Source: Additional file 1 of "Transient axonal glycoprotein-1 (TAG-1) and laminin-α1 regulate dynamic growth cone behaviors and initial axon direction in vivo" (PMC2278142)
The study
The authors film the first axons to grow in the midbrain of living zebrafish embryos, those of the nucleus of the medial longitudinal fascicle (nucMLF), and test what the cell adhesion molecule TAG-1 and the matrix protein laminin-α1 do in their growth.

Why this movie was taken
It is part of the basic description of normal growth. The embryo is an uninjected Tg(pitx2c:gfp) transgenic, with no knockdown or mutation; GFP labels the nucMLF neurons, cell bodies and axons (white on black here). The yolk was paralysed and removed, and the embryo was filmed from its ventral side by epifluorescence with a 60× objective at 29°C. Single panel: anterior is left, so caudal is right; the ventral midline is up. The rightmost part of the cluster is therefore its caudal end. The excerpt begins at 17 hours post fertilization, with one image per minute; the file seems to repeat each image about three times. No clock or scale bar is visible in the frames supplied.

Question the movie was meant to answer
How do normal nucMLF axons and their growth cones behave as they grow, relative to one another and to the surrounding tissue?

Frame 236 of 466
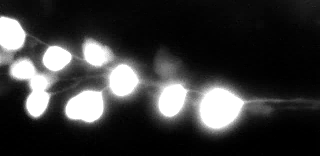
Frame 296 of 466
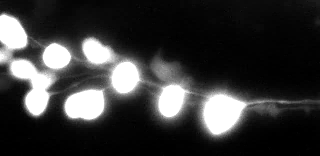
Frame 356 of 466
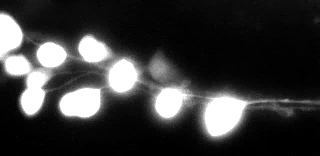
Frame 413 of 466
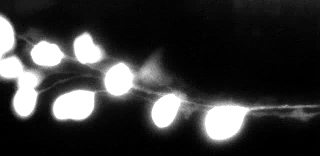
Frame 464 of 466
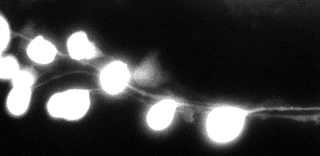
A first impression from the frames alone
The caudal soma moves sideways off the tract in one burst, with a lateral point present only while it moves. Seen: the offset between soma centre and bright axon grows mainly from about frame 236 to 356, then almost stops. During that burst (about 278-331) the soma is pear-shaped with its blunt point facing lateral, away from the axon. Once the drift stops it rounds up and keeps a flattened medial edge along the tract. Passive tissue stretch or embryo roll should be smoother and need not sharpen the leading side. Inference: the soma may actively step aside, or be squeezed aside, while the axon stays put, an early separation of cell bodies from the fibre path. Crowding by an unseen unlabelled cell is the main alternative.

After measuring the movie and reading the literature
A nerve cell body slowly slides off its axon
In one normal zebrafish embryo, the last cell body in a chain of early brain neurons shifted about 5 micrometres sideways off its own axon over roughly 85 minutes, mostly as a gradual drift, and its pointed side appeared only when about half of the shift was done; what moved it was not tested.

What could not be tested comes first: one focal plane, saturated somata and invisible unlabelled cells mean that neither roll in depth, nor crowding, nor active motility can be decided here. The count is one soma in one embryo, and the one comparable normal movie does not repeat its net shift.

The chain of early midbrain neurons ends in one large cell, the pioneer whose axon leads the tract. Its soma starts centred on its axon and ends beside it, away from the midline, with a flattened edge along the tract. In projection this is real. The offset is flat for the first 85 frames and then grows by 12.8 pixels, near 5 µm, the same at different thresholds.

The burst is not supported as described. The file has 155 distinct images at one per minute. Drift is already clear at frames 180-236; the claimed window, 236 to 356, carries 46% of the gain and 41% came earlier. One ramp, about 126 to 380, fits modestly better, with its start poorly fixed. In the first reader's favour, 236-300 is the fastest stretch, and a small rise of 2-3 pixels falls near the onset of the point.

The lateral point is real and does not begin at a refocusing step. But it appears only from about frame 272, when half of the displacement is done, and is sharpest at 296-356, when the mean drift has slowed to less than half. From about frame 305 the lateral edge hardly advances; the offset grows because the medial side draws in, perhaps partly a focus effect. A protrusion pulling the cell sideways should come before the movement. No process is visible at the tip at high gain, although halo could hide one. An earlier corner faced the other way, medially.

The next soma forward also moves lateral of the axon, but only after about frame 340, and rostral cells go medially. This suggests rearrangement of the cluster, yet the late start of that neighbour counts against one shared carrying movement. Fits of the cluster are inconclusive.

In the other normal movie the caudal soma makes a large transient lateral extension and keeps a lateral point, yet ends nearer its axon. Point and displacement are therefore separable.

The paper shows the displacement in Fig 2a, from this movie, without comment; the passages read treat this soma as a landmark. Passive movement of somata away from anchored axons is known in the zebrafish olfactory placode. I favour slow local displacement, at about even odds; active stepping aside is not supported, though not excluded.

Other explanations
1. Embryo roll or depth change seen in projection (about 17%). For: single focal plane, several refocusing steps, a large shift at frames ~85-95, opposite drifts of caudal and rostral cells. Against: soma C and its own axon separate while soma B holds its offset until ~340. Cannot be excluded.
2. Active sidestep led by a lateral protrusion (about 15%). For: fastest drift at 236-300, a small rise in offset near the onset of the point, and lateral protrusions in S2 and S5. Against: the movement starts well before the point, and the mean rate is lower (0.10 px/min) while the point is sharpest; no thin lateral process at gain 6, though halo could hide one.
3. A second, superimposed soma emerging sideways (about 10%). For: the soma is saturated, internally unreadable and larger than its neighbours. Against: one smooth outline, and its lateral-medial width shrinks (41 to 37 px) rather than growing.
4. Saturation or focus artefact (about 5%). Against: the offset agrees across thresholds and the point does not start at a refocusing step. The width does drop at refocusing steps, so part of the medial withdrawal may be focus.

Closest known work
Nearest: PMC5561127 (passages opened), zebrafish olfactory placode: cell bodies move laterally away from anchored axon tips; the movement is shown to be mainly passive, probably squeezing by neighbours. Same: somata leave while the axon stays attached. Differs: another tissue, and there the axon forms by this movement, whereas here it is already long. Left as new: only that one nucMLF pioneer soma may do something similar, about 5 µm, with cause unknown.
PMC6584357 (passages opened), newborn spinal neurons: basal protrusions retract, the apical process detaches and the cell rounds before the axon grows. Same: transient shape changes in early neurons. Differs: before axon growth, and longitudinal.
PMC2857861 (passages opened), facial motor neurons migrating in the hindbrain: other cells; no nucMLF passages found.
PMC2278142 (source): shows the displacement in Fig 2a without comment.

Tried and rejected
Burst with breaks at 236 and 356: fits modestly worse than one ramp, and 41% of the gain precedes it. Lateral point as a focus-step product: onset does not match. Rigid or affine motion of the labelled cluster, as explanation or as exclusion: inconclusive, since residuals of other cells are as large as that of C and cell T is clipped by the frame edge. Pole-row width: too noisy, contour angle used instead. Faint lateral process at gain 6: none seen, but halo could hide one. Positive control: the edge measure detects the lateral extension visible in S2.

